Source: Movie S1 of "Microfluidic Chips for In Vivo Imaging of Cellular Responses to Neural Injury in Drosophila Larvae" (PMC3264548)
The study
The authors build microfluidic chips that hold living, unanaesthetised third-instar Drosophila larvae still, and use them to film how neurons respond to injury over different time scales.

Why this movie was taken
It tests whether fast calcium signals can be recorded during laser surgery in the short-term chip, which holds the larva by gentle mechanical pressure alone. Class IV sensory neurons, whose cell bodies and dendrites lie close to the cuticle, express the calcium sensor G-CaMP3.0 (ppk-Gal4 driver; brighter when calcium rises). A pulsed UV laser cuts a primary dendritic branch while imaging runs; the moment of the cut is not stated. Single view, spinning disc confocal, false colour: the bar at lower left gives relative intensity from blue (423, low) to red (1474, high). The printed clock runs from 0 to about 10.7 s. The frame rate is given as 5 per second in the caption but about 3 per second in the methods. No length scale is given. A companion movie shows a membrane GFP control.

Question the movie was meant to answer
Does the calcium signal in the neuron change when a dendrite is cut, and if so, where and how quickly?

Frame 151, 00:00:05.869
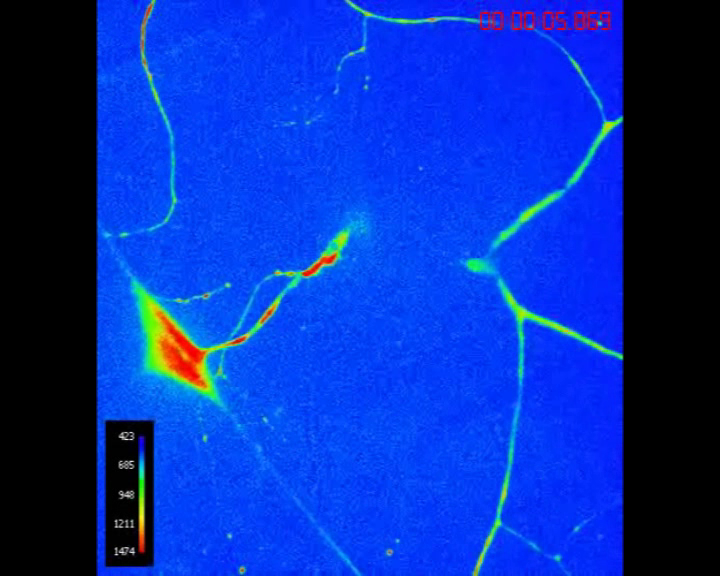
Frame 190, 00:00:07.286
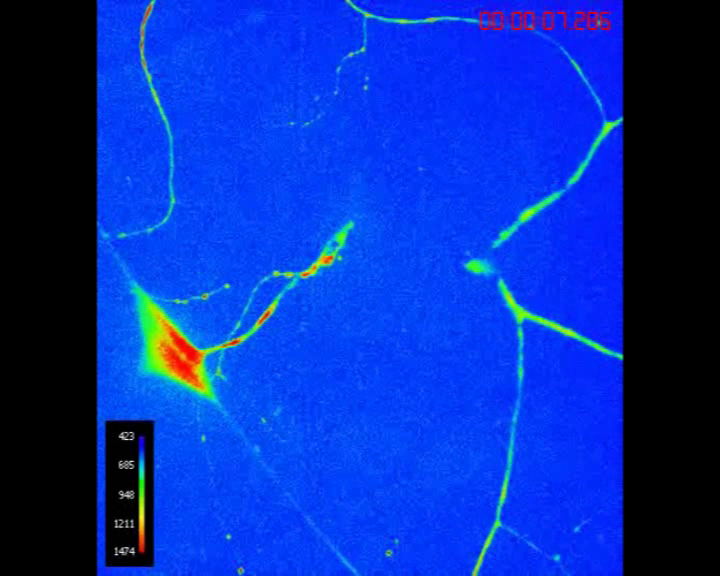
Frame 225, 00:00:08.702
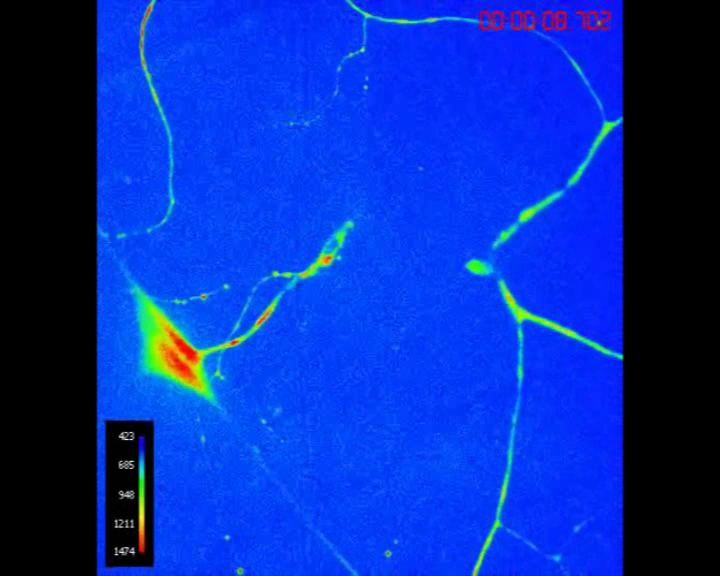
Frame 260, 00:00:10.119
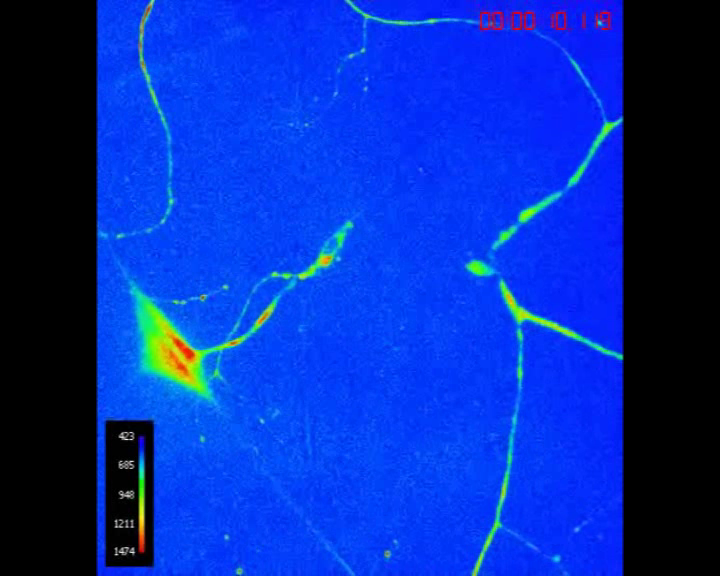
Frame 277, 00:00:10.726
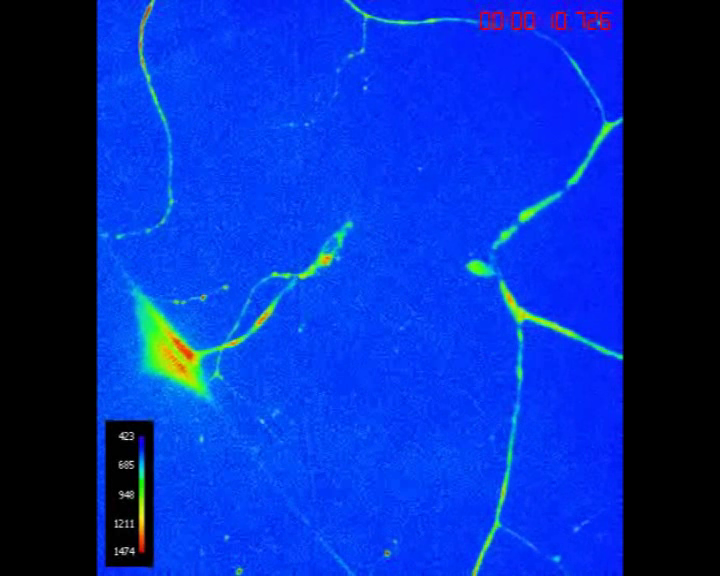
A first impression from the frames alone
A second, delayed G-CaMP rise in only one of the two daughter branches beyond the cut. Seen: after the common decline, the segment leading to the second fork brightens again from about 6.9 s and approaches its level just after the cut. The other daughter of the same torn fork, close to the bulb, stays dim and uneven, and branches farther out stay level. Bleaching cannot raise signal, and a field-wide focus shift should not select one daughter so readily. Inference: calcium may be entering again near the wound in one daughter, perhaps through an unsealed hole, a late-opening channel or store release. Cytoplasm gathering there or local refocusing could look the same.

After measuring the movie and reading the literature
Cut nerve branch re-brightens while its branches bead
After a laser cut in one fly neuron, one short piece of branch beyond the cut dimmed and then brightened again over about four seconds; because the nearby branches were pinching into beads, material gathering there is a likelier cause than a second burst of calcium, but this film cannot tell the two apart.

No test in these data separates calcium from cytoplasm: there is one G-CaMP movie, one neuron, one plane and no reference dye. What follows about cause is inference.

When the laser cuts this nociceptor's main dendrite at about 4.45 s, G-CaMP brightens throughout the severed arbor and fades. One short piece, between the torn fork and the next fork, then brightens again. That is real: its integrated signal falls to about 2050 by 6 s and climbs to about 2760 by 10.7 s, a 34% gain against a scatter of 58, while the sister loses about 14%. Background is flat, the next fork moves at most 0.25 pixel, and nothing is clipped.

The description needs amending. The torn bulb brightens too. Within the segment the wound end drops to 0.36 of its earlier value while the middle rises to about 1.6; the near part of the next branch gains and its outer part loses. Unevenness grows in 5 of 7 distal stretches, all near the wound; the two farther ones show little change or a fall. So the rise happens while the nearby arbor beads.

I therefore favour, at about 55%, gathering of indicator-filled cytoplasm. The severed side loses 6% of its summed signal over the same interval, which permits transfer without proving it. The authors' Figure 2A, 13 s after the cut, shows the segment as a compact wedge and the bulb as a dot, with their branches nearly gone. In the calcium-insensitive control, a branch near the cut gains 66% as a bead forms, so delayed local brightening does not need calcium.

Several measurements go the other way. Most of the segment (78% of positions) rises, not just one bead, and it does not widen. The hub region gains 10% and the field 3.5% late, as renewed calcium would give. The control is not a clean match: its trunk and another branch also rise and fall, its cell body changes size, its label is in membrane, and the branch is still joined to the cell body. Refocusing is thus a live rival in both movies. I put renewed or retained calcium at about 25% and refocusing at about 17%.

The paper plots cell bodies only and does not discuss this late behaviour; Figure S3 is a schematic. The nearest paper opened reports a second calcium peak hours after axotomy; beading within seconds of mechanical stress is known. What is left is a seconds-scale, one-daughter rise seen once, cause untested: mainly a warning that G-CaMP in severed neurites needs a reference colour.

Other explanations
1. Renewed or retained calcium (entry or store release) in segment and bulb: about 25%, alone or added. For: most of the segment rises, width does not grow, and the hub total rises. Against: the wound end darkens and the maximum lies away from it; gain alternates with loss; the arbor is beading at the same time. Untested: no reference dye.
2. Local refocusing as the tissue recoils: about 17%. For: single plane, bulb shifts about 2 px and sharpens, equivalent width narrows slightly in 2 of 3 parts, and refocusing is evident in the control movie. Against: second fork moves at most 0.25 px and the sister falls. A z change of one segment is not excluded.
3. Display, compression, bleaching or background artefact: about 3%. The background is flat, the rise spans over 20 distinct images, and bleaching has the wrong sign.

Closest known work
Nearest: PMC8612704 (opened in passages): cultured mouse DRG axons with GCaMP6 plus mRuby3. A first peak at the laser cut, then a second from under 4 to nearly 10 h later, before swelling and fragmentation. Same: a second rise in a severed neurite. Differs: hours, axons, with a red reference.
Left as new: only the timing (about 2 s after the first transient) and the place (one daughter dendrite plus bulb), in 1 neuron, cause untested.
PMC3264548 (source, opened in passages): same cell; plots soma only, shows the beaded end state in Figure 2A.
PMC8973397 (opened in passages): early local rise, then a whole-axon rise hours later.
PMC8785443 (opened in passages): YFP axons form varicosities within 5 s of fluid pressure; same time scale of beading, different insult and cell.
PMC12502544 (opened in passages): excitotoxic dendritic beads keep high calcium; supports a mixed rival; mouse, no cut.
PMC3780720 (opened in passages): zebrafish axons bead before fragmenting after transection; filmed every 2 minutes.
PMC8390926 (opened in passages): same neuron class, laser lesions, dendrite-wide GCaMP6f responses of several seconds; no delayed one-branch rise in the passages read.

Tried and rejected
Global drift, bleaching, clipping and background change as causes. Swelling as a width increase: looked for by FWHM and equivalent width, not found. Strict conservation of signal: not testable, since calcium decay and flow out of the field are unknown. My earlier reading of the control as a one-sided rise: withdrawn, because trunk and right branch also rise, as does the mid upper-branch box sum (63 to 86, though its peak falls). The first script failed on an import, the second ran out of memory, an RGB nearest-colour map left large residuals and was replaced by a hue map. Movies S3-S6 were not opened because they use other cells, labels and time scales. Ten literature searches found no seconds-scale second rise in one daughter dendrite; this is limited to open-access titles and abstracts.

